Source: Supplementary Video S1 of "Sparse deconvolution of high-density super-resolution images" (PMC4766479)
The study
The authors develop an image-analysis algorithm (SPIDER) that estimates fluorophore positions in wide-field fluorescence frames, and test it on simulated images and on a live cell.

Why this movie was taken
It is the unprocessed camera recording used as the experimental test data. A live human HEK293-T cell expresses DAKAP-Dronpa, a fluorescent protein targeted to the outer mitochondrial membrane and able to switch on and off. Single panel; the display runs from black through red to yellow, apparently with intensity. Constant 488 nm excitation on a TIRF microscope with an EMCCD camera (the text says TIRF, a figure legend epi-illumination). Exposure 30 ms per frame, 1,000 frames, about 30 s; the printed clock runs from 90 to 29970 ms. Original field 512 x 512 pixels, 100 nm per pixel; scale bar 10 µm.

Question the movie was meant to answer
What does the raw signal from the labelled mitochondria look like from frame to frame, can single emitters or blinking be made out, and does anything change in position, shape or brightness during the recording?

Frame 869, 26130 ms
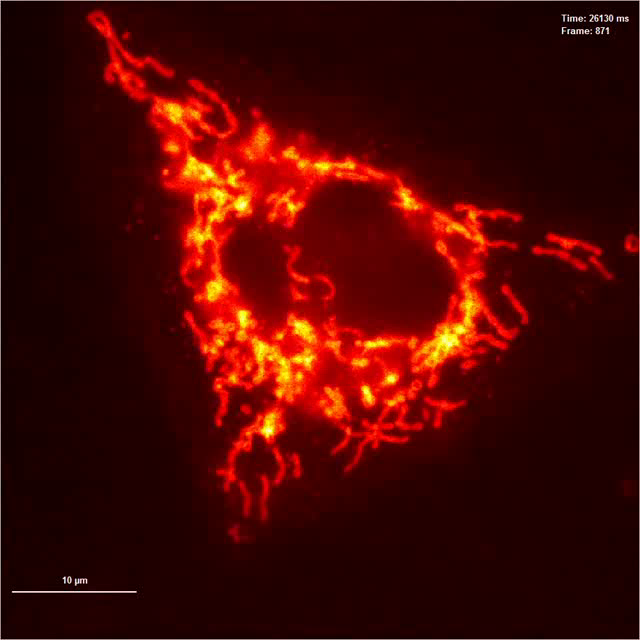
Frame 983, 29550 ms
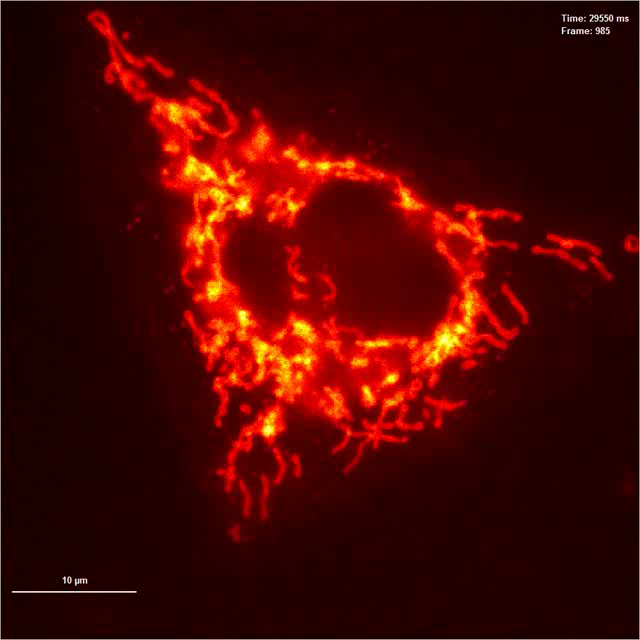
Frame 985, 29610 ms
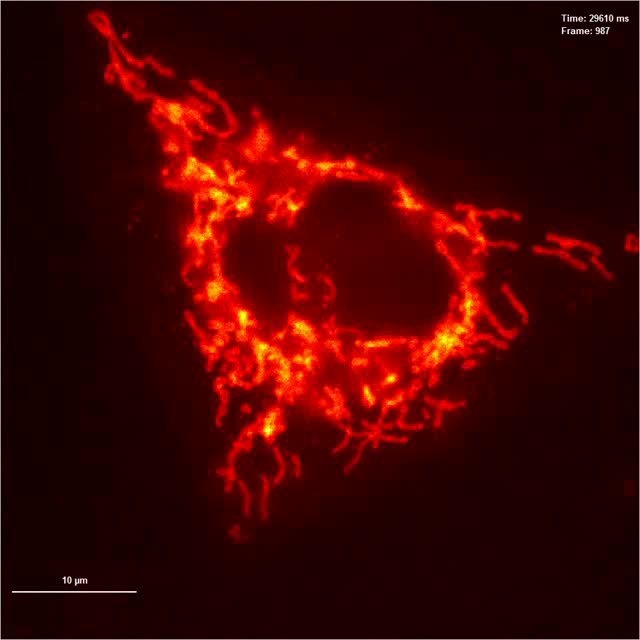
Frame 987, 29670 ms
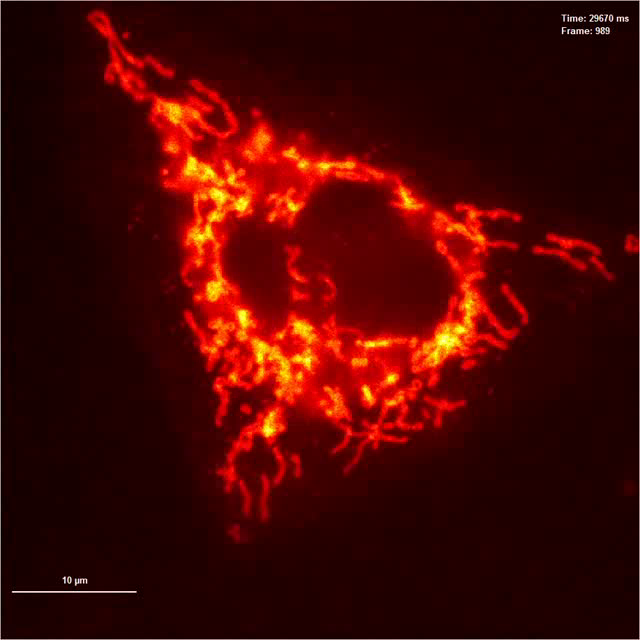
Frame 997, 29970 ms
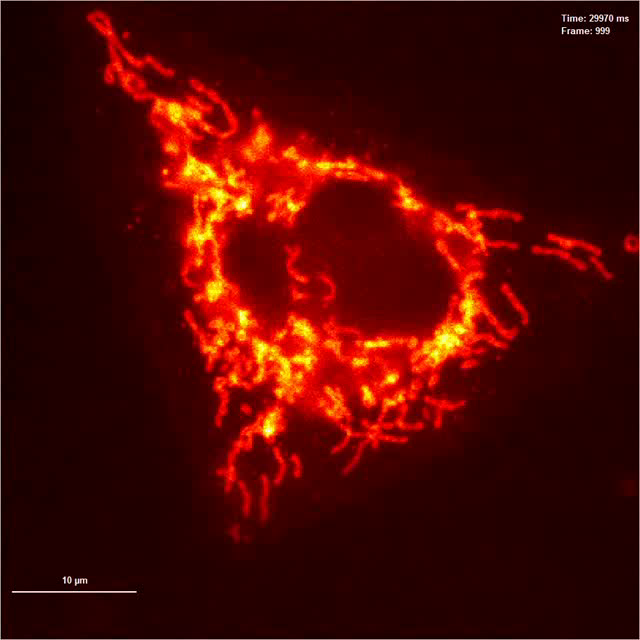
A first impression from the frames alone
A thin mitochondrial tubule is sent out and withdrawn within about 6 s. Seen: a thin process absent in earlier frames projects over the dark margin at frames 854, 869, 883 and 911, is shorter by 940-968 and is a stub by 983, while its base stays put. Established: kinesin can pull thin tubules from mitochondria in other mammalian cells (PMC7478960). Inference: extension and retraction at similar speeds would fit motor pulling, then loss of the motor or track and elastic recoil. It would be an exploratory probe rather than transport. Swinging or tilting into focus is the main alternative.

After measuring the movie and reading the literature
A short mitochondrial branch stretches, then springs back
In one cell, a short mitochondrial stub that had sat almost still for 23 seconds lengthened by about one micrometre over five seconds, more and more slowly, then suddenly shrank most of the way back within about two seconds, as if whatever held its tip had let go.

No microtubule, motor or depth was imaged, so what moved this branch is untested, and everything below rests on one event in one cell.

The first reader saw a process appear on the left wall of the dark region, shorten and become a stub. The excursion is real, but it did not start from nothing. A short, faint stub sits there from the first frame and hardly changes for 23 s. From about frame 770 it turns towards the dark region and lengthens by about a micrometre. The same tracker gives at most 8 false detections in 370 earlier kept frames, and drift is at most 0.12 pixel. The reader's refutation, a process fading at constant length, fails: a fading fixed profile leaves nearly five times the error of a moving edge, and the bright peak travels inwards through intermediate positions.

The two phases do not have similar speeds. Extension slows from 0.3-0.5 to about 0.1 µm/s while the tip brightens. At frames 933-935 the tip abruptly starts back at about 1.1 µm/s and slows. Synthetic constant-speed retractions placed in the real noise do not reproduce this slowing.

A branch pulled against rising resistance, let go, and relaxing passively would behave this way. Several measurements limit that reading. The real curve is less exponential than a simulated exponential, and a mixture of two fixed shapes fits the retraction profiles better than my simple moving edge, although it does not give the right kinetics. The base dims during extension, but other wall sites change as much. Distal light gain exceeds base loss. The return is incomplete by the last frame, and the process is no thinner than ordinary tubules.

The main rival is a stub tilting into focus. Its turning axis favours this; its undimmed proximal part speaks against it. A full tilt model was not run. The paper's other movie covers a different patch and cannot test either.

The source paper does not describe the event: its means blur it away and its time series show another region. Kinesin-driven extension and withdrawal of mitochondrial tubules is established (PMC7478960; PMC10998583), and quick, elastic-looking retraction is reported for peroxisomes (PMC5888202). The original 2015 mitochondrial paper could not be opened. What remains is one well-resolved time course of a known behaviour. The uncompressed frames, with labelled microtubules and fast 3D imaging of further events, would decide between pulling and tilting.

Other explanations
(a) Tilting or swinging of a fixed-length stub into the focal plane, about 20%. For: original stub is steeper, its axis turns, and distal light rises from 182 to 9584 units while the base loses only about 1500, so light is not balanced. Against: a rod laid flat should dim near its base as its projection lengthens, but the proximal part holds (138 before, 143-146 during; stub pixel z +0.5); the peak moves through intermediate positions. A quantitative three-dimensional tilt model was not run, so this stays open; a tilt caused by pulling is a mixed case. (b) Steady motor-driven retraction, about 5%: constant speed rejected by injection, though a slowing motor is not. (c) Another organelle sliding over the stub, or two fixed states exchanging, about 4%: a faint separate spot at (233,225) pre-exists near where the tip ends, and the two-shape fit is good; kinetics and continuity with the wall speak against. (d) Codec or display artefact, under 2%: lasts many refresh intervals and passes normalisation.

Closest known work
Nearest: PMC7478960 (opened), mitochondrial dynamic tubulation: thin tubules rapidly extended and retracted, KIF5B-driven on microtubules. Same: extension and withdrawal from a mitochondrion. Different: no sudden-release or slowing kinetics in passages read. PMC10998583 (opened): force-pulled mitochondrial tubules mostly retrieve (19.5% divide instead); same fate, no recoil curve in passages read. PMC10215794 (opened): review of extensions, including the exploration idea; high retraction velocity shown for peroxisomes. PMC5888202 (opened): peroxisome protrusions can quickly retract, suggesting elastic membrane; same asymmetry, other organelle. PMC7090928 (opened): artificial vesicle deformations retract on detachment from, or shrinkage of, microtubule ends. Wang 2015, PMC4650629, the original mitochondrial paper, could not be opened and may hold such kinetics. Left as possibly new: only the 60-ms time course of one mitochondrial event.

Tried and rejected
Pure swinging in angular kymographs: signal at larger radius arrives later and leaves first, so rotation alone is not enough. Drift. Constant-length fade, tested on profiles and by injection: rejected. Constant-speed retraction by injection: rejected. Clean single exponential: not reached either. Staircase steps as motor steps: they fall on codec refresh frames. Thinner-than-normal tubule: not supported. Light balance as proof of membrane drawn from the base: does not balance. Base dimming as firm evidence: downgraded, as other wall sites change as much. Base column tracking at y=240 jumped to a neighbour in two bins and was discarded there.

